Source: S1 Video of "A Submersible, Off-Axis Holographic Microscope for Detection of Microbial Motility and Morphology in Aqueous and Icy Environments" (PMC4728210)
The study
The authors build a field digital holographic microscope and use it on brine, ice and seawater samples from sea ice near Nuuk, Greenland, to test whether microorganisms can be detected by their shape and movement without stains.

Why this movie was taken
It is one of the example recordings of sackhole brine from Malene Bay, imaged under in situ conditions (brine about -4°C) in a thin closed chamber. No dye or label is used. Illumination is 405 nm laser light; grey levels come from a reconstructed hologram, probably the amplitude (similar to bright field), but the caption does not say so. Chlorophyll absorbs at 405 nm and can look dark. Reconstruction was generally on one z plane, so objects at other depths are out of focus. Most recordings in the study show some passive sample drift, and particles also show Brownian motion. Single panel; no clock or scale bar; frame interval not stated for this file.

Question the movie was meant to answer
Do any objects in the brine move in a way that differs from drift and Brownian motion, and if so, how?

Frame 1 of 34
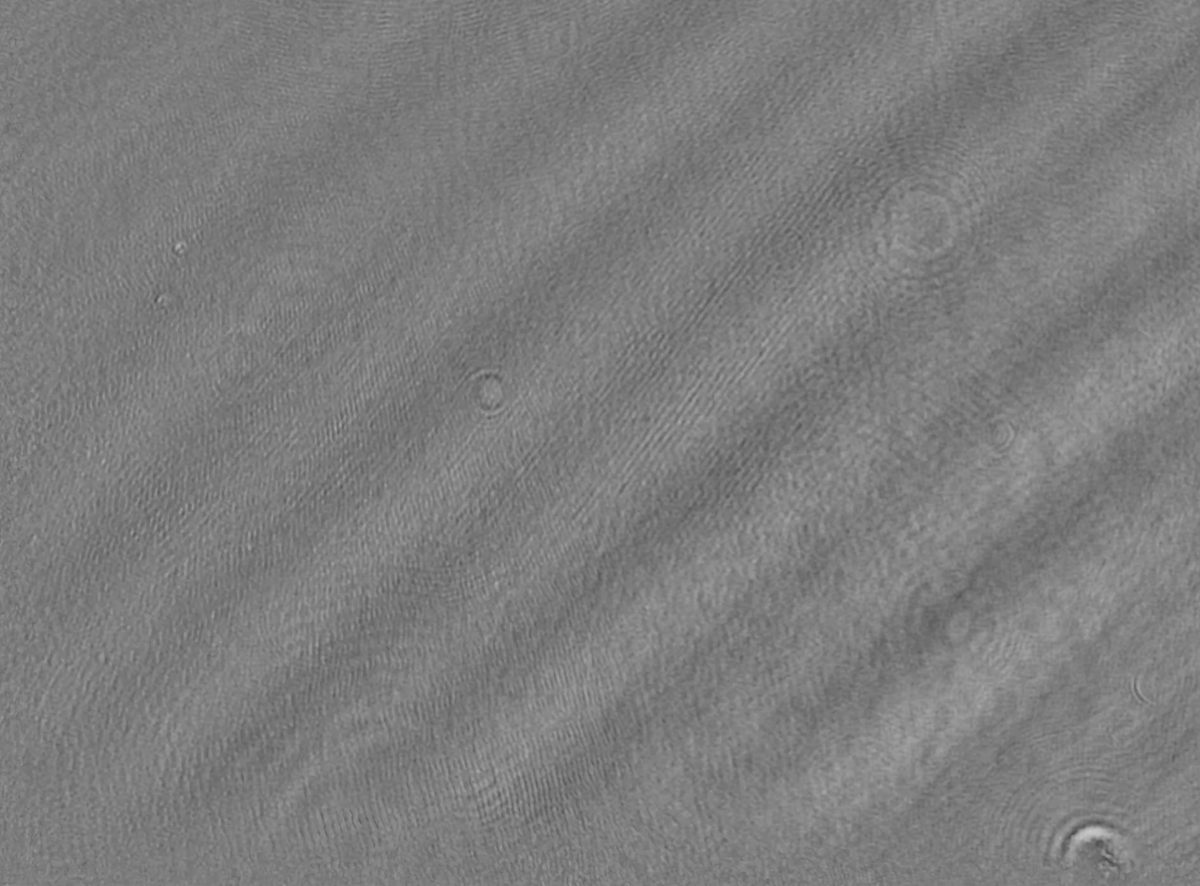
Sea-ice brine is a habitat of liquid channels left between ice crystals as salt is squeezed out of freezing seawater; it stays fluid at about -4°C because it is so salty. In other sea-ice work these channels hold bacteria, diatoms, flagellates and other small protists, living with mineral grains and detritus. Cold, viscous brine slows both flagellar motors and diffusion, yet some cold-adapted bacteria and algae are known to keep swimming, which could let them reach nutrients, light or better salinity. The recording asks whether any cell here does so: a swimmer must use its own energy to travel along a path that neither the shared drift of the fluid nor random Brownian jitter can explain.

At the start the brine is sparsely populated. Two compact specks close together lie near the focal plane and are small enough to be single microbes, while several ringed objects are bodies at other depths, whose shape cannot be read. One larger, strongly scattering body at the edge of the field could be an alga, a detrital clump or a mineral grain. The broad diagonal bands are interference, not structure in the brine. No object shows an unmistakable cell shape, and one frame cannot reveal motility, so which of them are alive remains open.

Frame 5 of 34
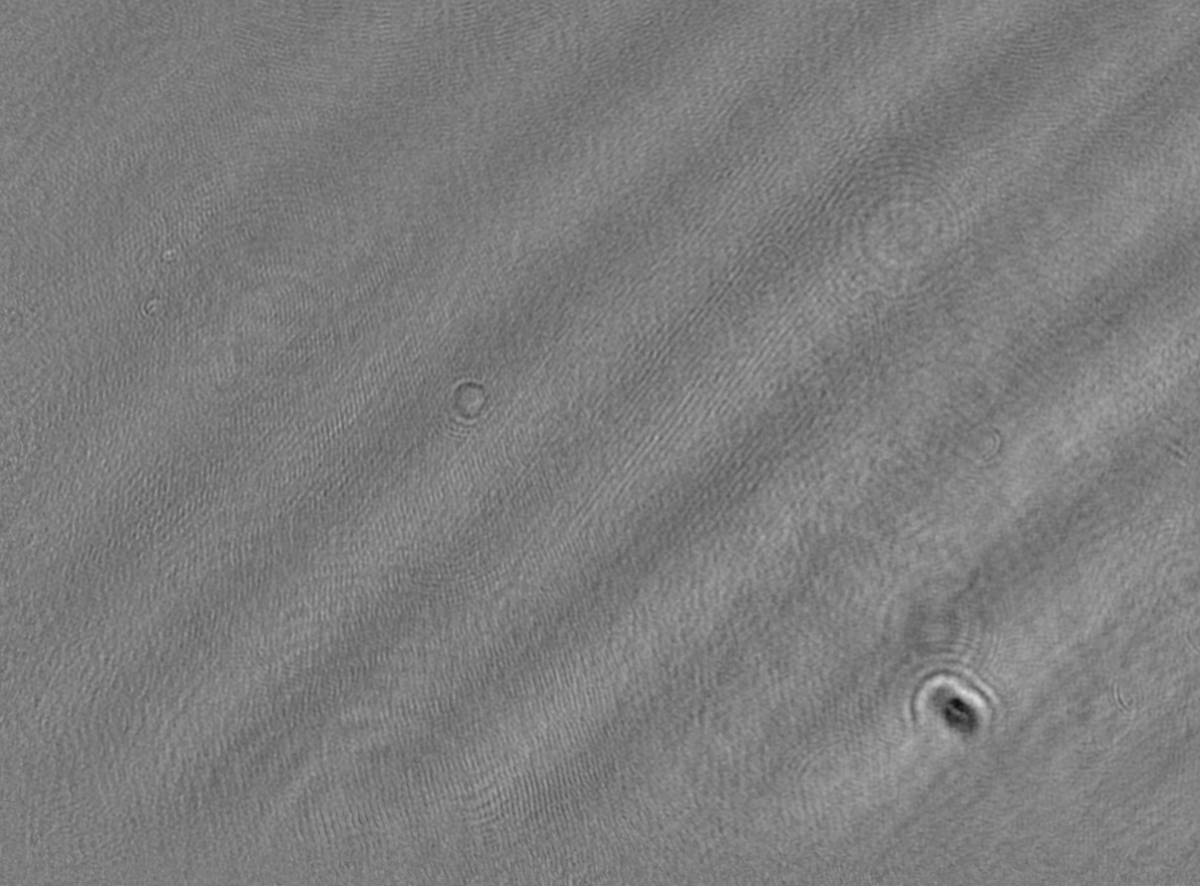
The large body is very probably a living cell swimming on its own power, so the detrital clump or mineral grain suggested earlier now looks unlikely. It enters from the edge and, once clear of it, travels about one body length per step on a nearly straight diagonal. The two small specks and most ringed bodies shift together by only about a tenth of that distance or less. This common shift is the brine's passive drift, and the cell's path runs steeply across it. One faint, broadly ringed body, far from the focal plane, moves against the drift at about a fifth of the cell's pace; it may be motile, or the fluid may move differently at its depth. Brownian motion would not give the large cell so persistent a path, least of all for the biggest object here.

The cell's dark, elongated body lies roughly along its path, with its tilt changing by about 20 degrees, perhaps as it rolls or wobbles. A flagellated protist, possibly an alga, would fit: chlorophyll absorbs at 405 nm, though scattering or defocus could also darken it. No flagella are resolved. Settling or buoyancy could also give a straight track, so a turn would be stronger evidence. The specks show no independent motility.

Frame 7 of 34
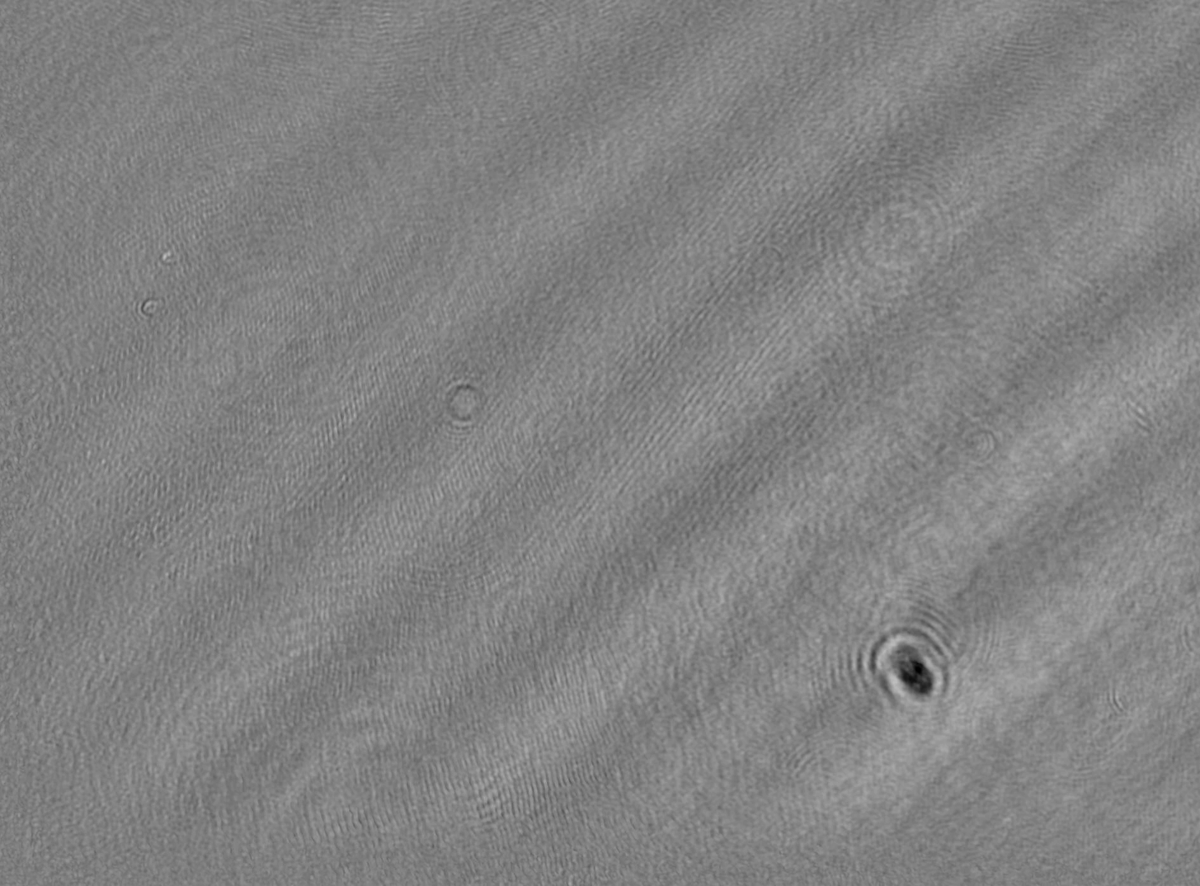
The large cell keeps swimming along its diagonal path, advancing about one body length while the specks and most ringed bodies drift together only about a tenth as far. It holds still for the first half of the interval, but so does every drifting particle, so this is almost certainly a repeated video frame and not a pause in swimming. Persistent heading across several steps fits steady propulsion, probably by flagella, although none is resolved and there is still no turn to exclude settling or buoyancy.

The body now tilts more steeply than its track, by nearly 20 degrees. A cell that rolls or wobbles as it swims would present a changing profile like this, as many flagellates are known to do. Its halo has closed on the side facing the field edge it came from. That probably follows from distance to the edge, where diffracted light is lost, so it is no evidence of a change in depth. The two specks still show no independent motility.

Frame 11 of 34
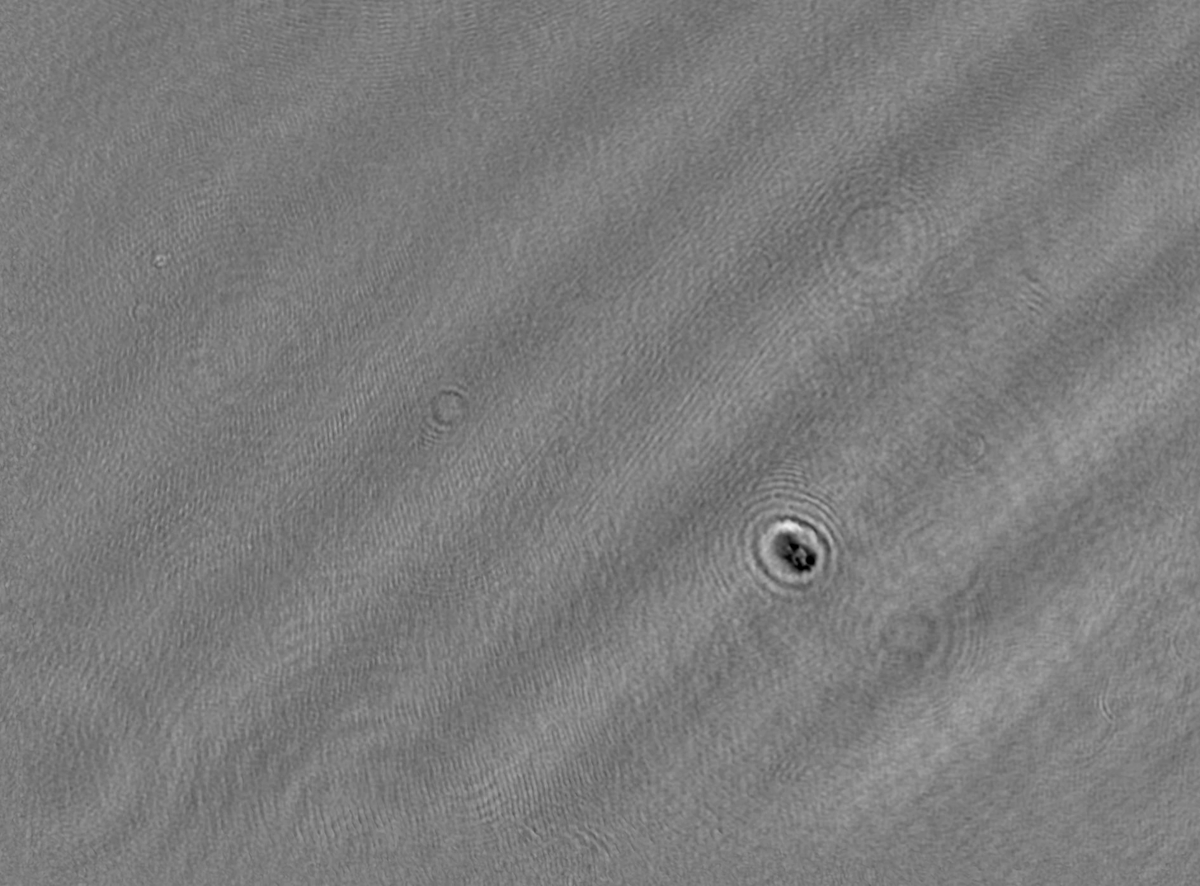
The large cell keeps swimming, and its path now begins to bend. Each step carries it more sideways than the last, so its heading swings gradually by roughly 15 to 20 degrees, and its long axis turns the same way, bringing it closer to the line of travel. The drifting bodies move only about a tenth as far. Settling or buoyancy should not produce such a curve in this fluid, so the bend strengthens the case for self-propulsion. It may be a slow turn or part of a helix, a common path among flagellates. The standstill midway again stops every particle too, so it is a repeated frame.

The cell's interior changes from nearly uniform to mottled, as expected if internal parts rotate through the light or the cell shifts in depth; the darkest region trails, possibly pigment. A faint body at another depth, now clear of the cell's halo, only drifts. One small speck fades, probably by leaving focus.

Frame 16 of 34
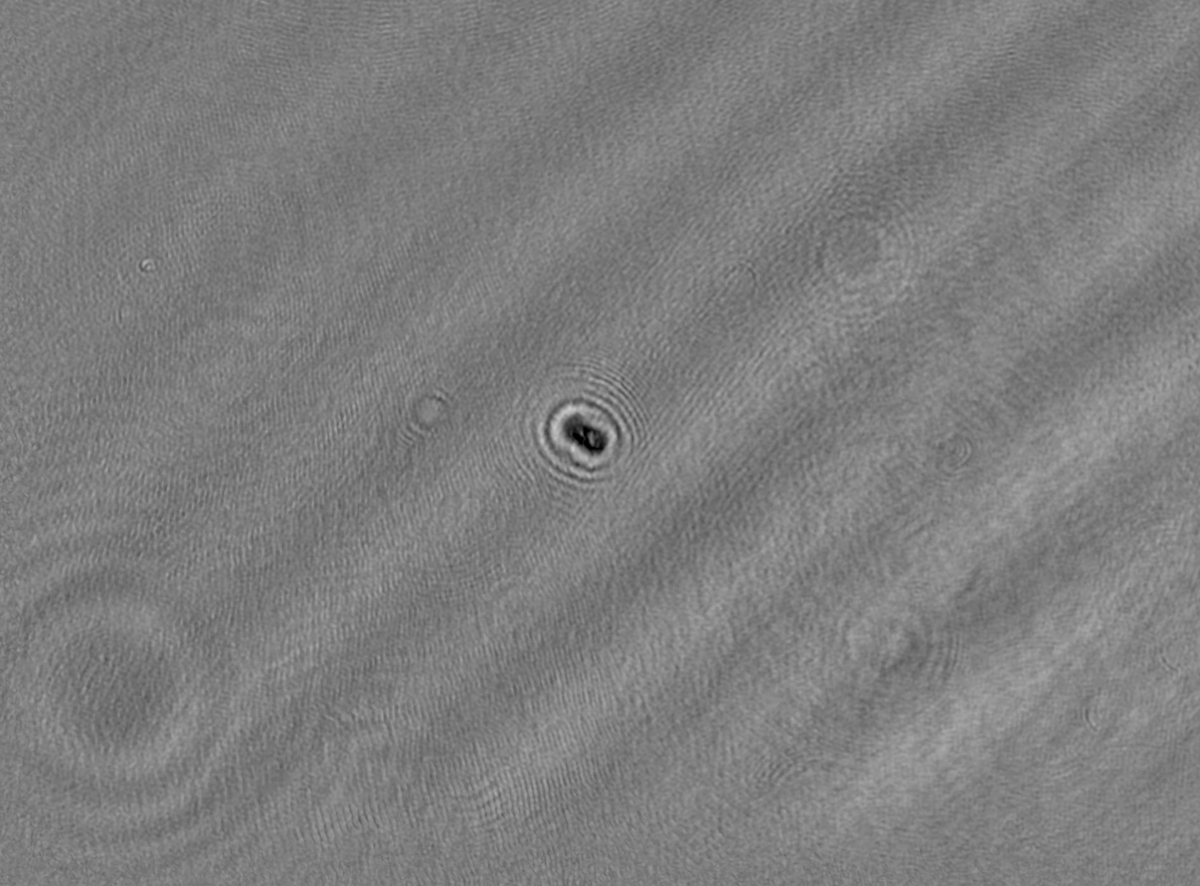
The large cell keeps swimming at a nearly constant speed, and its path bends further the same way, though in stages: the heading flattens, holds, then flattens again. Its long axis swings back and forth by about 10 degrees or more at nearly every step, now close to the line of travel, now away from it. Wobble superimposed on a turn would explain this, and so would part of a helix; the swing is too fast to resolve as a full cycle, so a helix remains a guess. The mid-interval standstill is again shared by every particle.

A second body, far from the focal plane, emerges near the edge ahead of the cell. Its broad rings strengthen as it moves inward, roughly opposite to the small shared drift of the specks and most ringed bodies. Its course is parallel to that of the faint ringed body seen moving against the drift since the start, and about twice as fast. It could be a second swimmer, but two bodies sharing one straight direction are also what a different flow at their depths, or settling, would produce. Its shape and propulsion cannot be read yet.

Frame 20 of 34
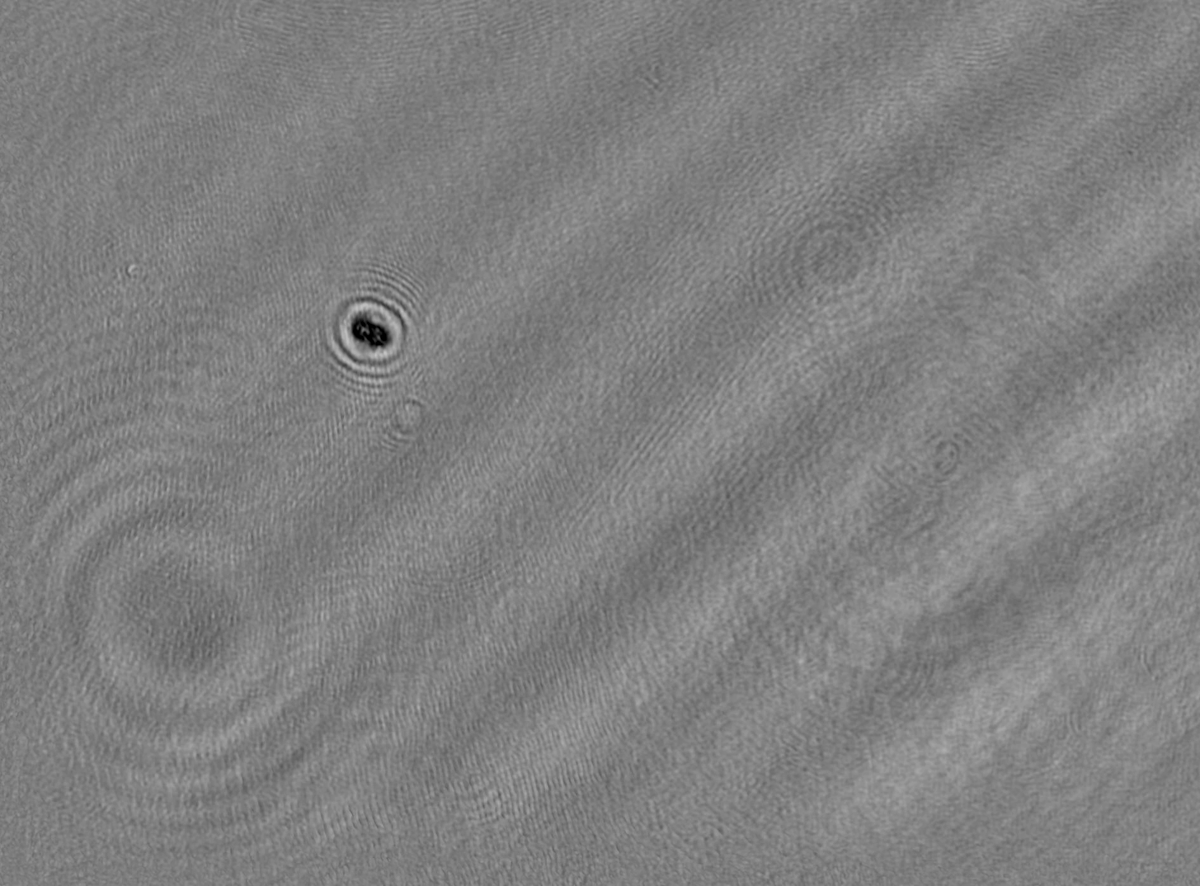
The large cell keeps swimming at nearly constant speed, but its turn does not continue: its heading flattens slightly, then steepens again by several degrees. This makes a sustained turn less likely and fits a shallow helix or wobble around a forward course, although a full cycle is still not clear. Its long axis tilts briefly toward the flatter direction, then swings back. Asymmetric flagellar thrust could cause such wobble, but no flagella are resolved.

The cell's image passes over a small ringed body, which reappears behind it having moved only with the shared drift. The two probably lie at different depths, so this is no sign of contact or feeding.

The second, out-of-focus body moves steadily inward against the drift, at several times the drift speed but less than half the large cell's. The faint body on the other side of the field, its rings now clearer, keeps moving parallel to it at half its speed. Neither wobbles or changes pace as the cell does, so a different flow at their depths, or settling, now looks at least as likely as swimming. The second body's ring spacing changes little, giving no sign of approach to focus.

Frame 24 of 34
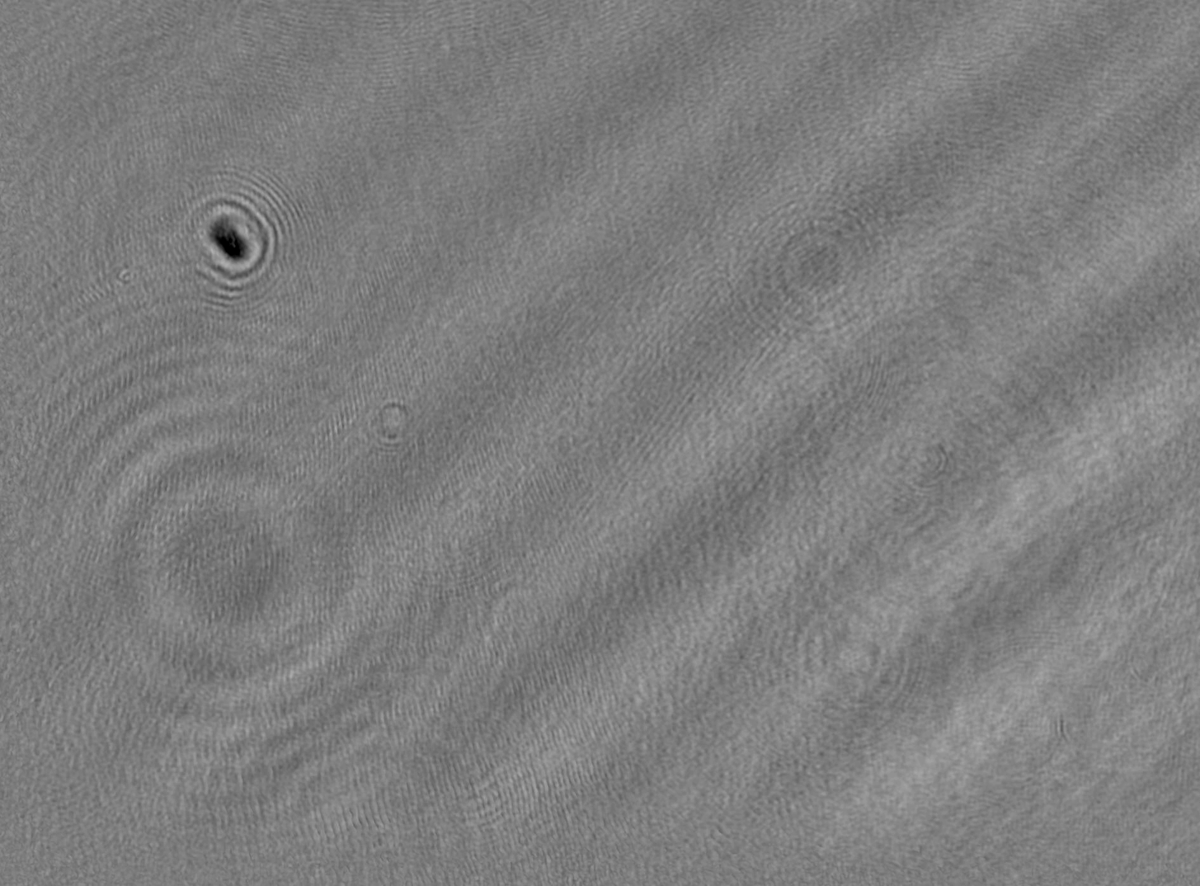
The large cell keeps swimming forward while its body wobbles markedly. Its heading steepens by roughly 10 degrees and stays near there, with step length only slightly shorter. Its long axis swings steep, shallow, then steep across successive steps, ending more upright than the track. A cell rolling or gyrating under off-axis flagellar thrust would move this way, which supports a shallow helix or wobble over a sustained turn. Near-alternate swings mean the true rhythm may be too fast to sample here. The two-lobed interior merges into one dark mass, as rotation or a small depth change could produce.

The small ringed body left behind only drifts, confirming it was not captured.

The second body continues steadily against the drift at about 40% of the large cell's speed, nearly at right angles to its path. One shared current cannot carry both the cell and this body. The faint body still travels parallel to it at half its speed, however, so a flow or settling acting at their depths could account for the pair. Its rings show no clear move toward focus.

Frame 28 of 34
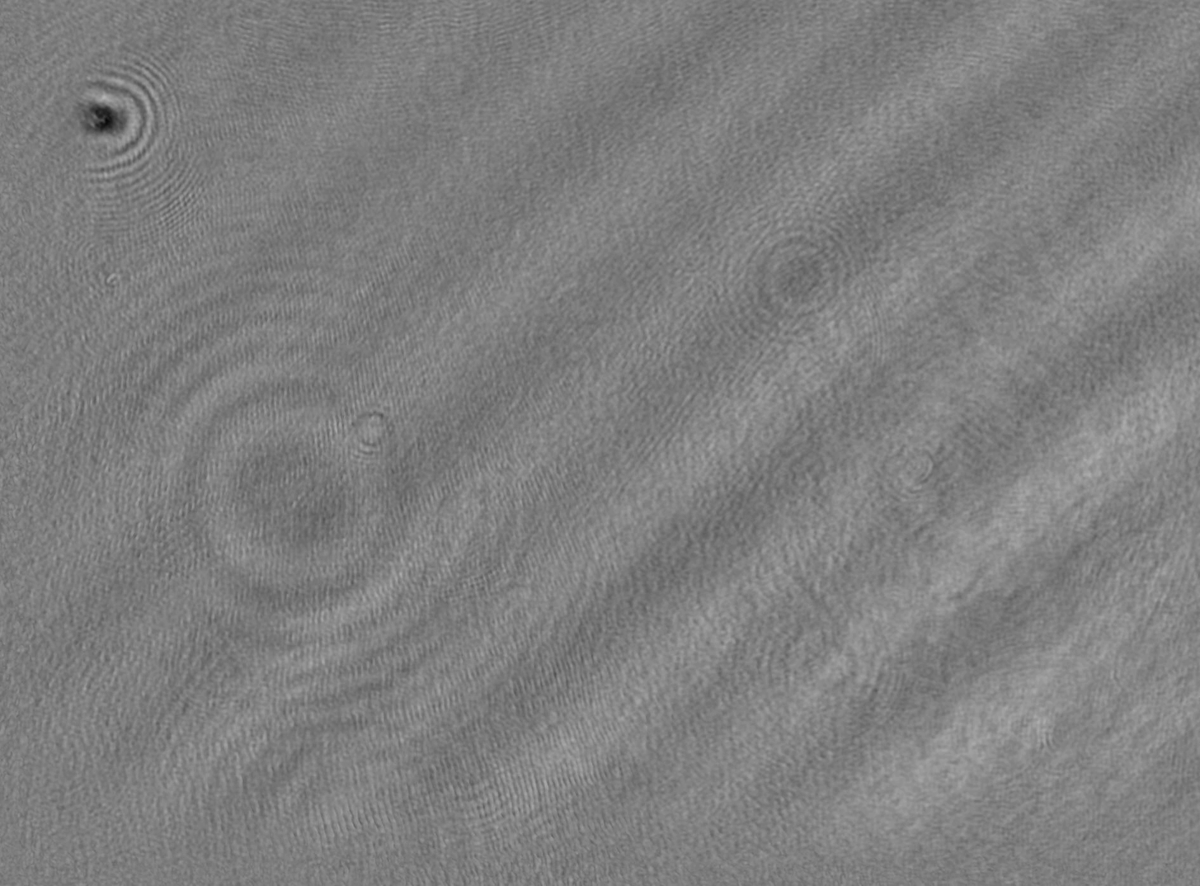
The large cell slows for the first time that a repeated frame cannot explain. It holds its course for three steps, each a little shorter than the last, then advances less than half as far while the drifting bodies and second body keep moving. Its profile also shortens to a compact, nearly round mass before lengthening again, almost level and at an angle to its steeper final step. The cell has probably pitched toward or away from the viewer, so that some of its swimming is hidden in depth, and then swung round. Its halo has faded on the side facing the field edge, as it was on the edge-facing side when the cell entered, so that change probably comes from the edge and not from tilt or depth. A real drop in flagellar thrust or the start of a turn is equally possible; one short step cannot decide.

The second body continues steadily against the drift, its image now overlapping the small ringed body's. That body still only drifts, so this shows no contact. The nearby speck also drifts passively.

